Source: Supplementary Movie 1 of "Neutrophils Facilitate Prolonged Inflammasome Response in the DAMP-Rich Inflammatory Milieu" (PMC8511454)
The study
The authors compare mouse bone marrow neutrophils and macrophages after activation of the inflammasome, a protein complex that activates caspase-1. Cells are primed with LPS (0.25 µg/mL, 2.5 h), then given ATP (2.5 mM) to activate the NLRP3 inflammasome.

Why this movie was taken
It belongs to an in vitro migration assay. Neutrophils from LysM-gfp/+ mice, which are GFP-labelled, were plated on fibronectin-coated dishes with or without LPS, some followed by ATP for 30 min or 1 h. Left panel: DIC (transmitted light). Right panel: the same field in the green (FITC/GFP) channel. Images were taken every 10 s for 30 min; the printed clock reads h:min:s. Scale bar 20 µm. The frames shown carry no treatment label. The frame count suggests that two 30-min recordings, probably of different treatments, may play one after the other with the clock restarting; this, and their order, are unsure.

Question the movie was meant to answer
How do neutrophils move on the dish, and does movement differ with treatment?

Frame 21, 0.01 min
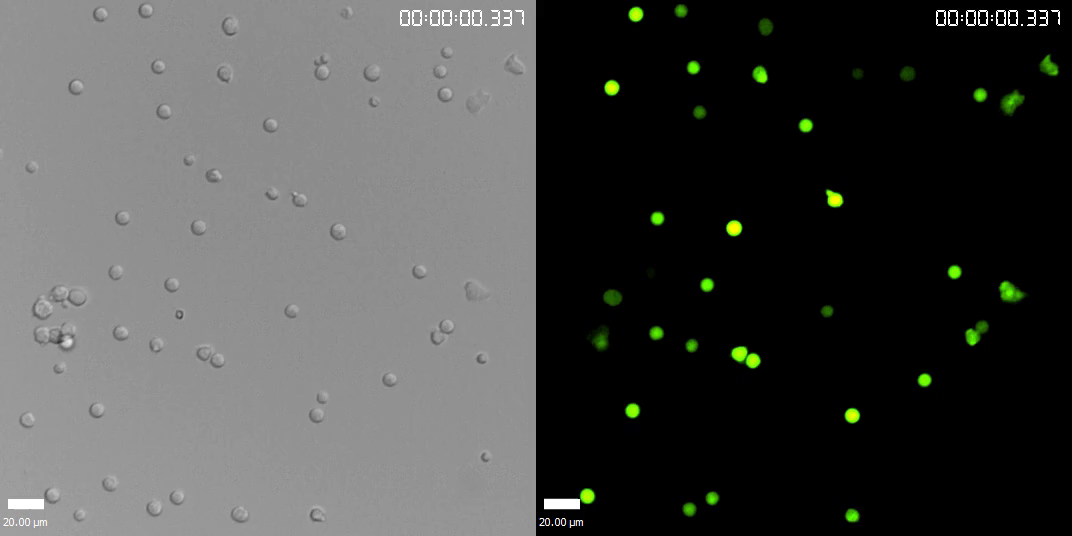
Most of these mouse bone marrow neutrophils, named as untreated on the title card, are resting or only loosely attached: they are round, about 7-8 µm across, with no distinct front or rear. A few have begun to engage the fibronectin, including three flattened, irregular cells toward one side of the field whose thin, ragged edges suggest lamellipodia. One bright cell carries a small knob, which could be an early pseudopod or a bleb.

GFP is driven from the lysozyme M locus, so it reports myeloid identity. Its uneven brightness probably reflects differences in maturity or expression, and the cells visible in DIC without clear GFP may be other marrow cells or very low expressers. Bright, evenly filled cells have kept their cytosolic GFP, which argues against large membrane rupture in them; dimness alone does not show leakage.

In other work, neutrophils crawl by gripping fibronectin through integrins, pushing actin forward at the front and contracting myosin at the rear. LPS, through TLR4, can promote adhesion and primes NLRP3; ATP, through P2X7 and potassium loss, then triggers caspase-1. The experiment asks whether neutrophils stay motile after these signals. These cells have received neither, so they give the unprimed baseline, although one frame cannot show who is migrating.

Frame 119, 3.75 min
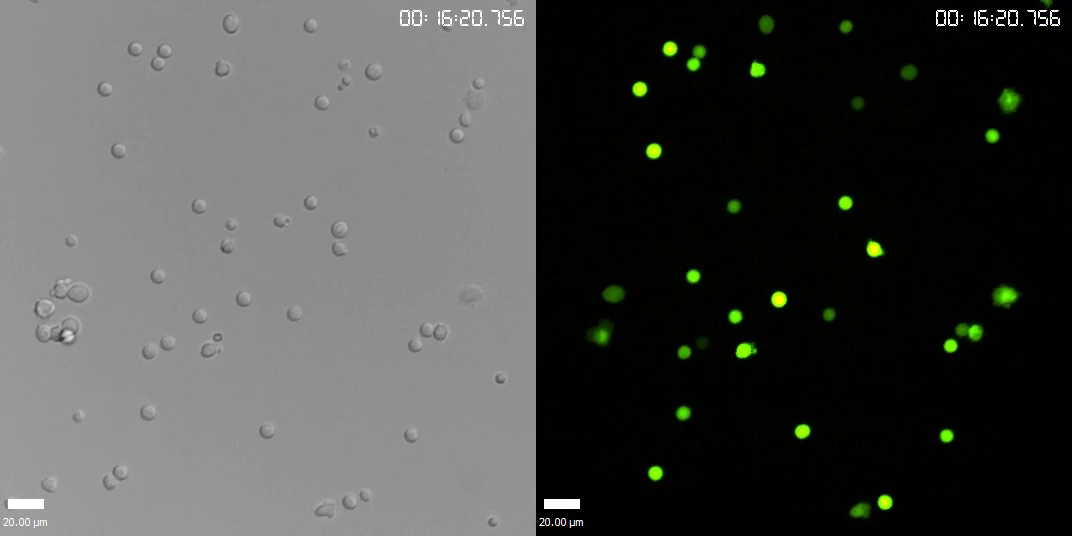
The untreated population is splitting into anchored and unattached cells. Most round neutrophils move the same way, about 35-55 µm in 16 min, without polarising, while cells beside them stay put. Fluid flow is therefore probably carrying loosely held cells; stage drift would shift everyone. Three drifters come to rest at about 10-12 min while others keep moving: two touching a fixed cell and one alone. A round cell can therefore gain enough grip to stop without spreading, and a neighbour is not always needed.

True crawling is rare. One of the three flattened cells moves against the flow and reaches the field edge, mostly after 8 min, at roughly 4 µm/min, so it must be pulling on the substrate, presumably through integrins and actin. The other two reshape their ragged margins but stay in place, as if protrusion and retraction never settle into a stable front. Another round cell spreads within the first few minutes and also remains anchored.

The bright knobbed cell shifts its protrusion from side to side while moving with its neighbours, so its displacement does not demonstrate migration. Bright cells keep their GFP, giving no sign of widespread lysis.

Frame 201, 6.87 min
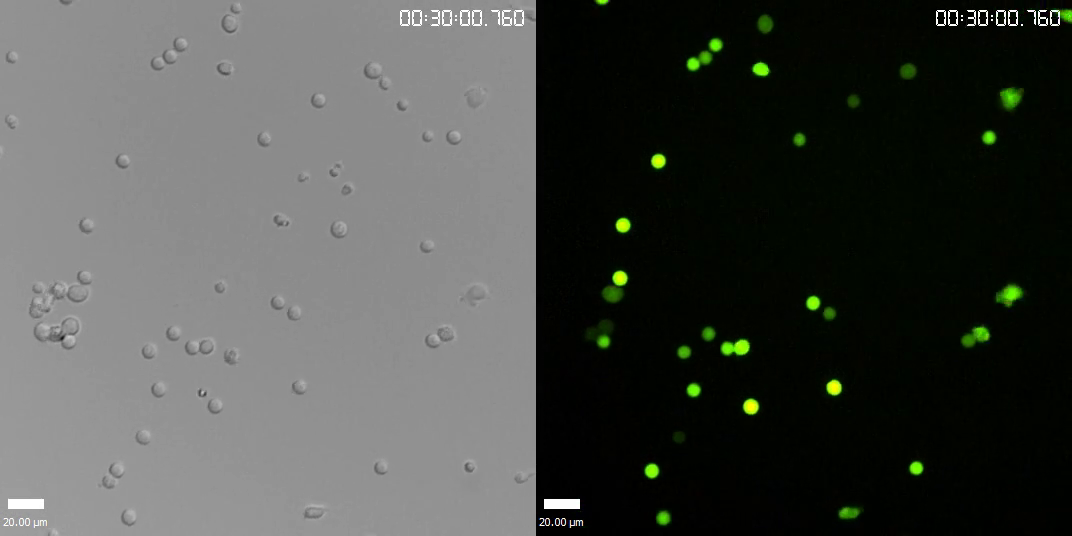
The split between drifting and anchored cells persists to the end of the 30-minute recording, and little productive migration develops. Loosely held round neutrophils now travel about 55-80 µm in under 14 min, faster than before, and their paths bend together. A shared turn points to fluid flow rather than individual decisions to steer. One drifter stops on meeting an anchored, shape-changing neighbour and stays beside it, so contact may help hold a cell that has gripped the dish poorly. Another stops at about 17 min with nothing touching it, so grip on the dish alone can also end the drift.

The anchored cells are active but inefficient. One flattened cell repeatedly stretches and shortens with almost no net displacement, probably because actin protrusion is not matched by stable front adhesion and rear release. The knobbed cell similarly extends and retracts while carried along. Exceptions are a cell moving sideways across the flow at the field edge at roughly 5 µm/min, perhaps the earlier crawler returning, and another that briefly enters and leaves on the opposite side.

Bright cells still retain cytosolic GFP, so widespread lysis is not evident.

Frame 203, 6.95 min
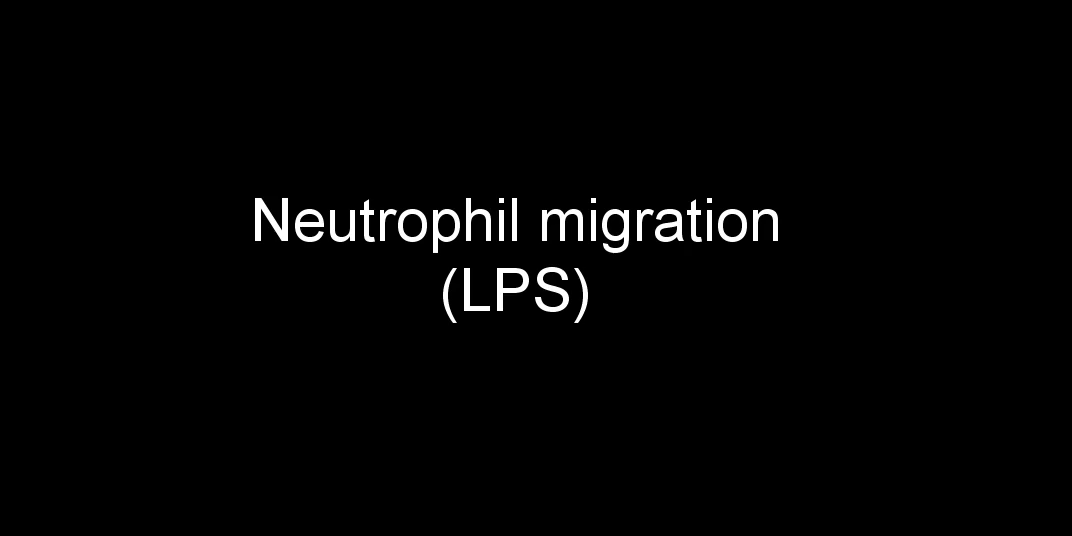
No cells are visible in this interval. A title card naming LPS separates the two recordings, so the neutrophils that follow are LPS-primed. The poorly attached population seen so far was labelled untreated at the start, so its sparse crawling is a baseline for unprimed cells rather than an effect of the inflammasome.

In other work, LPS signals through TLR4 to activate p38 and β2 integrins, strengthening neutrophil adhesion and spreading, and it raises NLRP3 and pro-IL-1β. LPS alone usually leaves NLRP3 unassembled until a second signal such as ATP arrives, so the coming cells should test priming without strong caspase-1 activation. If priming promotes migration, more cells should flatten, polarise and travel in independent directions instead of drifting together. The next field probably holds different cells, so only population behaviour can be compared.

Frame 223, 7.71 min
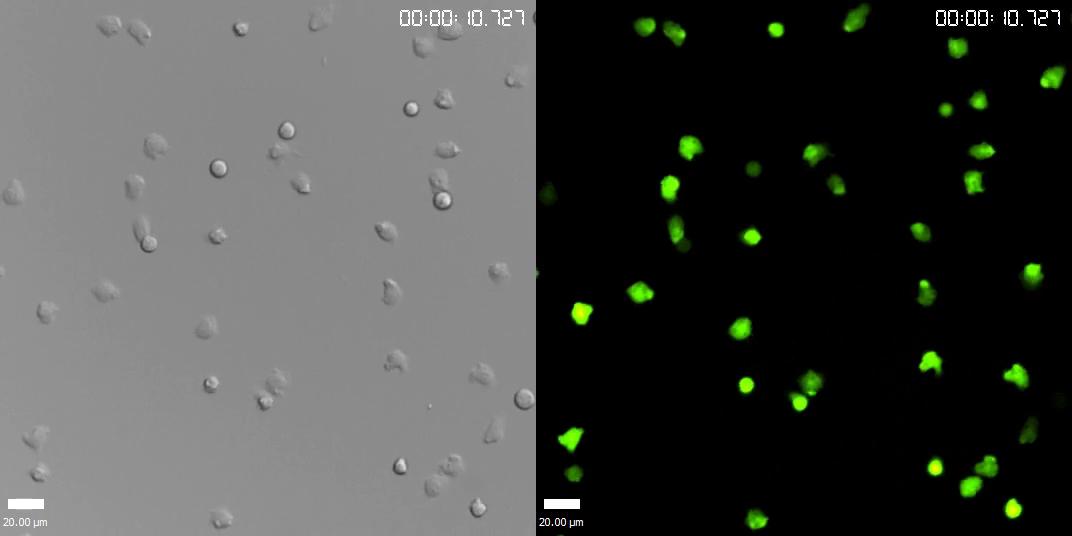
Most neutrophils in this LPS-treated field have already gripped and spread on the fibronectin, unlike the mostly round population in the first recording. The clock reads only 10 s, so they attached before imaging began, presumably during priming. Most GFP-bright cells are flattened to about 12-15 µm with angular or lobed margins, and several are elongated with no common orientation. This fits stronger integrin adhesion and actin protrusion downstream of TLR4, though one moment cannot show who is crawling.

The spreading is mainly myeloid: several smooth, round cells have faint or no GFP and are probably other marrow cells or low expressers. A few compact cells are bright, partly because a rounded cell is thicker, so some neutrophils remain poorly spread.

GFP is retained throughout the spread cells, arguing against widespread lysis, as expected for priming without ATP. Small dark spots inside some are probably vesicles or vacuoles that exclude GFP.

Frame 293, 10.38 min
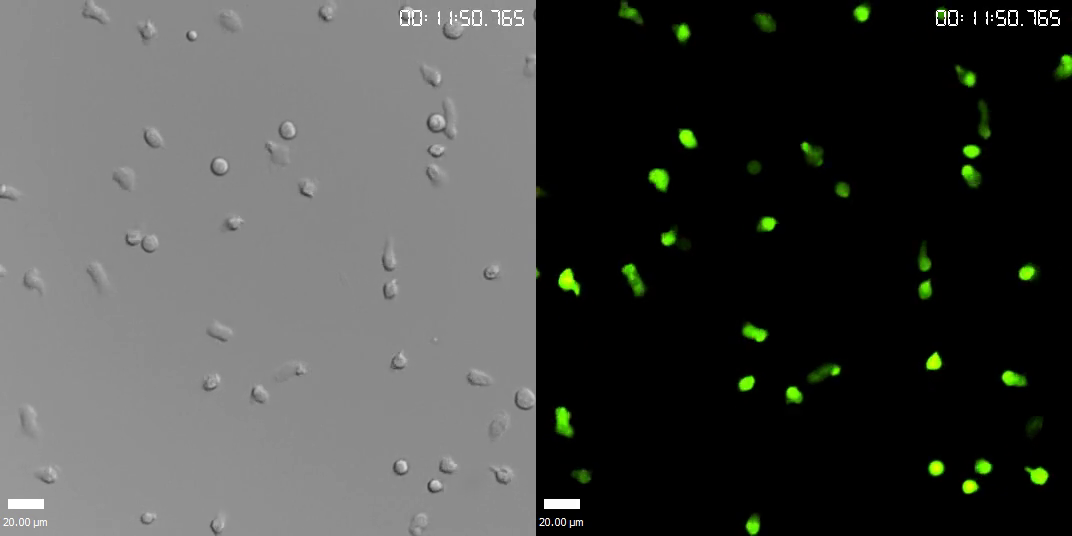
The LPS-treated neutrophils now turn adhesion into individual movement, though slowly and in steps. Many first pull in their lobes and become compact within about 4 min, then re-extend, and by 12 min several are elongated to 15-20 µm. One bright cell shows the sequence clearly: it rounds up and stays nearly still for about 8 min, then pushes out lobes and moves roughly 15 µm in the next 4 min. This probably reflects myosin contraction followed by renewed actin protrusion along one axis, on integrin grips that can both hold and release.

Neighbours shift by about 5-20 µm in different directions, two touching cells separate, and others change shape without moving. Flow cannot explain this: round, GFP-poor cells beside them stay fixed, ruling out stage drift, while a few loose round bodies drift together along a separate shared path.

Bright cells keep their GFP while reshaping, so priming has not caused widespread lysis. Compared with the first recording, more cells are deforming and moving independently, though migration remains modest.

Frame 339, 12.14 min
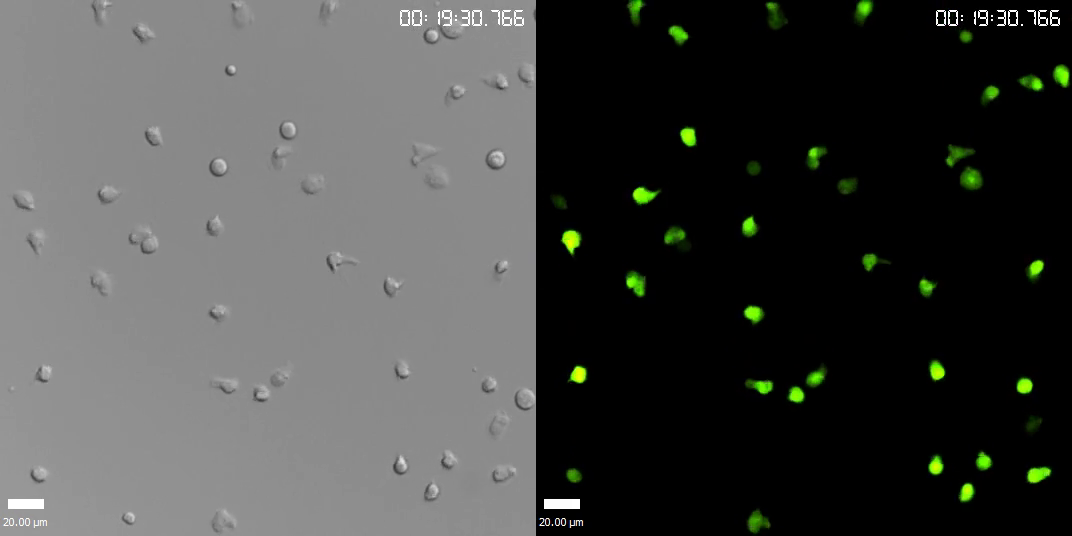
A subset of the LPS-treated neutrophils now sustains polarised crawling, covering about 20-35 µm in under 8 min (roughly 3-4.5 µm/min), a clearer migration than I described before. One cell leaves its touching neighbour, which stays put, and travels about 29 µm trailing a thin tail. A cell near the opposite edge stretches, drags a tail, spreads broadly, then pulls it in and ends compact about 27 µm away. This probably reflects actin pushing a front forward while myosin contracts a rear that releases its integrin grip late. The crawlers head different ways, so no shared chemical gradient is evident.

Other neutrophils extend and contract with almost no net movement, so priming has not made the population uniformly motile. A round, GFP-poor cell breaks free of its neighbours after about 13 min and drifts roughly 38 µm without polarising, along the same diagonal as a small loose body, probably carried by flow. Crawling cells keep bright GFP, giving no sign of lysis.

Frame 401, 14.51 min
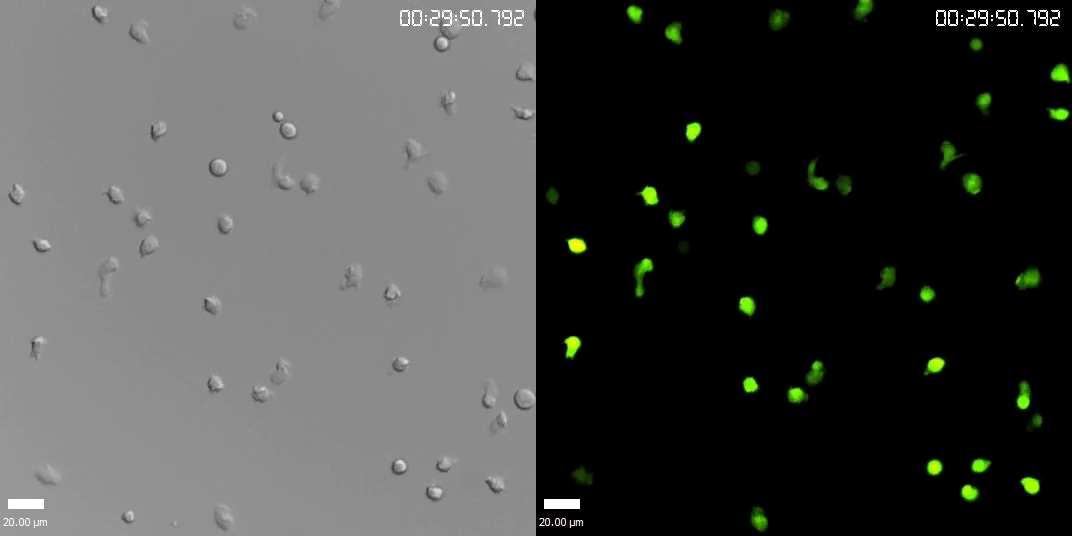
The LPS-treated neutrophils end the recording strongly attached and busy reshaping, but few convert this into travel: most end within about 10 µm of where they were 10 min ago. Protrusion, probably actin-driven, keeps switching sides before a lasting front forms; one bright cell puts out a tail on one flank, then the opposite one, and stays put. Another stretches to about 20 µm without leaving its site.

The clearest crawler moves about 16 µm against the loose-body drift, its narrow tail behind, so it must be pulling on the dish. A polarised cell near the opposite edge covers about 23 µm, but along the drift direction, so flow may assist it. The round, GFP-poor cell drifts out of the field, and the small body travels about 36 µm to meet an anchored round cell.

Spreading cells dim as they thin, while compact ones stay bright, so lysis is still not evident. Priming thus appears to favour adhesion and intermittent, independent crawling; no ATP condition has been identified here.

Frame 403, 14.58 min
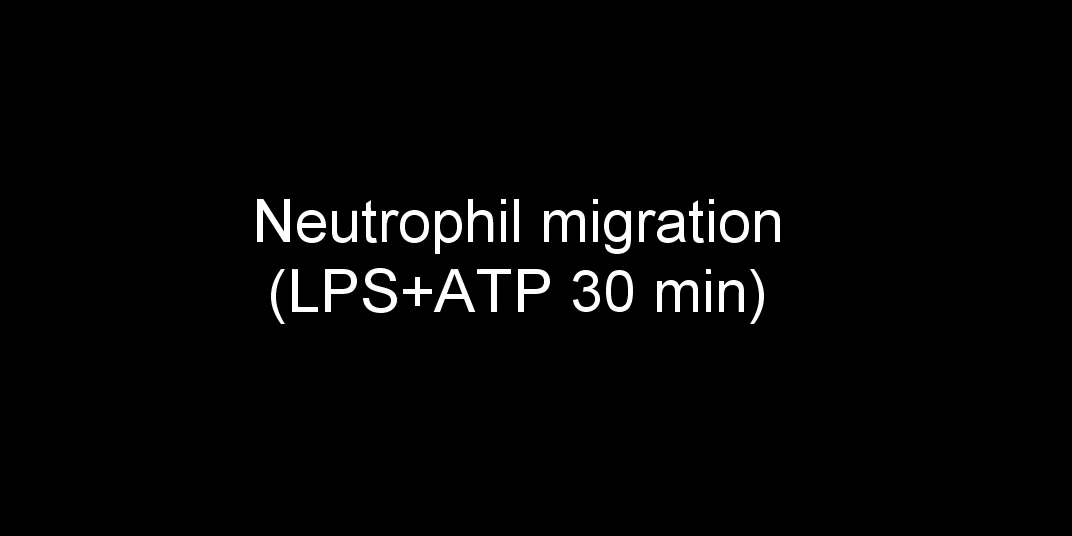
No cells are visible in this interval, but a title card now names LPS plus ATP for 30 min. It precedes a third recording, so the movie holds more than the two suspected. This supports reading the spread, intermittently crawling neutrophils just seen as LPS only, and the next ones as the first cells given the NLRP3 trigger.

In other work, ATP opens P2X7, potassium leaves the cell, and NLRP3 recruits ASC to activate caspase-1, which matures IL-1β and cleaves gasdermin D. Macrophages often then swell and lyse, while neutrophils tend to resist lysis and can release IL-1β alive.

If these neutrophils stay intact, they should keep cytosolic GFP and go on reshaping and crawling. If they undergo pyroptosis, they should round up, stop moving and lose GFP. ATP and its breakdown product adenosine can also alter neutrophil motility through purinergic receptors, so changed movement alone would not demonstrate inflammasome activity.

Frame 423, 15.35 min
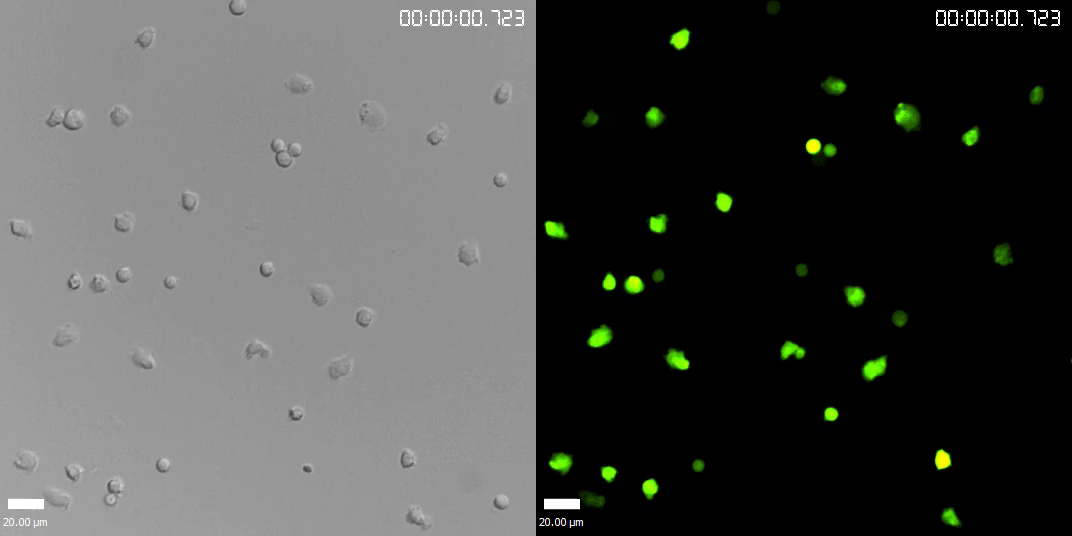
These neutrophils, probably already exposed to ATP for about 30 min, remain intact and attached. The clock is still below 1 s, so they spread before imaging began. Many GFP-bright cells are flattened to about 12-15 µm with lobed or angular margins, much like the LPS-only population, so the NLRP3 trigger has not made them all round up or let go of the fibronectin. Integrin adhesion and actin-based protrusion therefore probably survive ATP, although one moment cannot show who is crawling.

Most spread cells keep strong cytosolic GFP, which argues against widespread lysis. It does not show whether caspase-1 is active, since neutrophils can activate it without bursting. A few spread cells are dim, including one broad, mottled cell; thinness, low expression or partial leakage could explain this, and only fading over time would favour leakage. The smooth, round cells with faint or no GFP resemble the other marrow cells or low expressers seen before ATP, so they need not be dying neutrophils.

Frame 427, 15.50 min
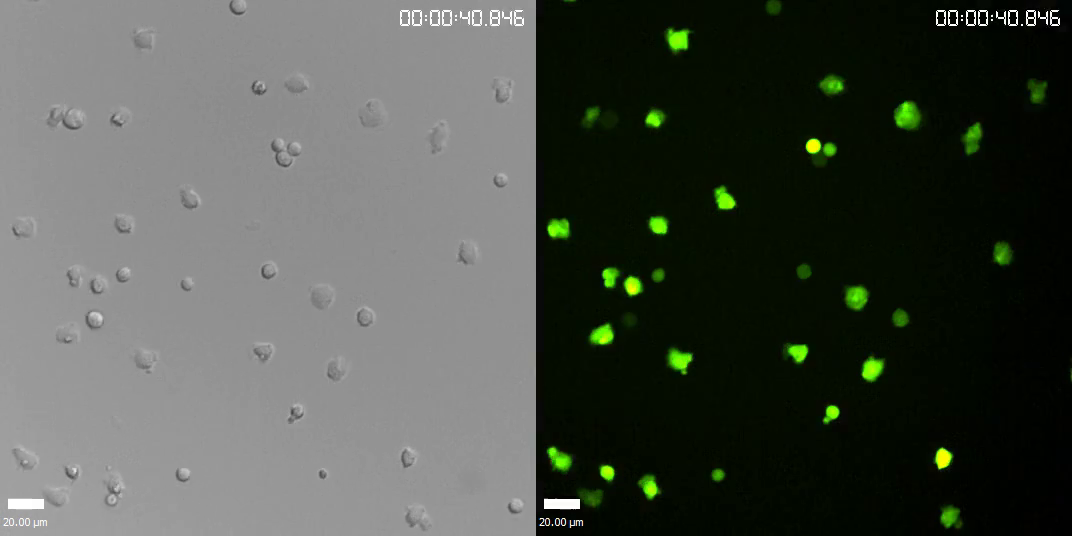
The neutrophils, probably ATP-treated, are actively reshaping, so the NLRP3 trigger has not paralysed their cytoskeleton. Within about 40 s on the clock, several bright cells push out new lobes, a compact one grows a small knob, and one near the field edge stretches to roughly 18 µm. This speed fits actin-driven protrusion with myosin contraction, although pressure-driven blebs could explain the rounder knobs. One cell gathers its bright cytoplasm into one lobe and leaves a dim trailing part, shifting about 3-4 µm, possibly the start of a crawling step. Most others barely leave their sites.

Several round cells and a small body shift together by about 9-12 µm without polarising, so flow probably carries them. Two further round cells with little or no GFP appear in this interval; one was first out of focus, so it was probably settling from the medium.

Bright cells stay filled with GFP. The background and faint cells brighten together, probably from display scaling rather than leaked GFP.

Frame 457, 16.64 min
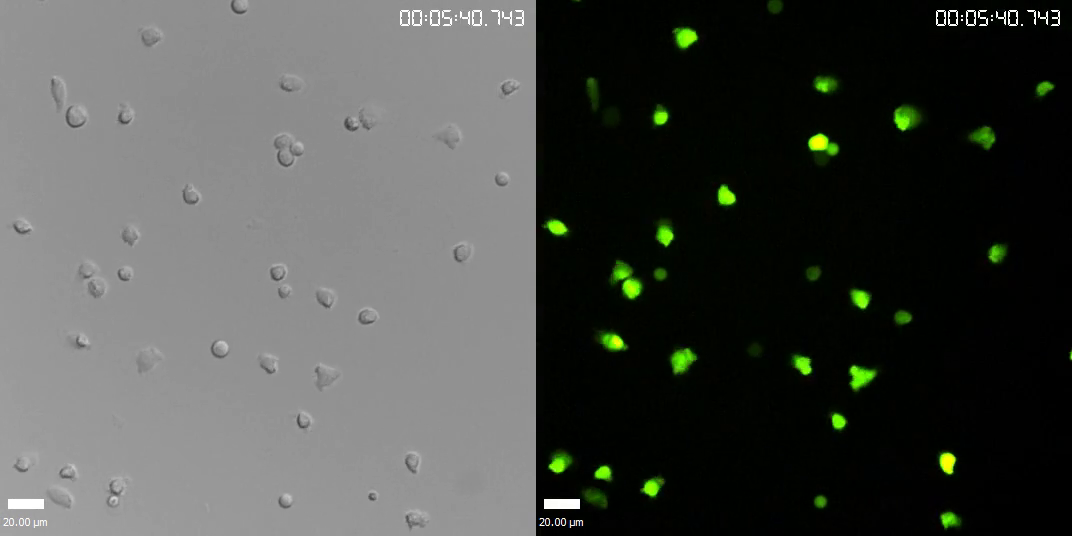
The neutrophils, probably ATP-treated, are still cycling through extension and contraction, but little of this becomes travel. Over five minutes on the clock most attached cells end within about 8 µm of where they started. One compacts by about 2-3 min and then spreads again into a three-lobed shape. The small knobbed cell reabsorbs its knob within a minute, becomes two-lobed near 5 min, and is compact again 40 s later. This reversibility suggests actin protrusion answered by myosin contraction, not the terminal swelling of pyroptosis.

New spreading still occurs: a bright round neutrophil touching two others flattens within a minute. The clearest directed move is by a dim cell that stretches to about 19 µm after 4 min and shifts about 13 µm past its round neighbour, across the flow, so it is probably pulling on the dish.

Several unpolarised round cells drift together by 55-70 µm, while fixed neighbours exclude stage drift. Bright cells keep GFP, and the background dims again, supporting display scaling over leakage.

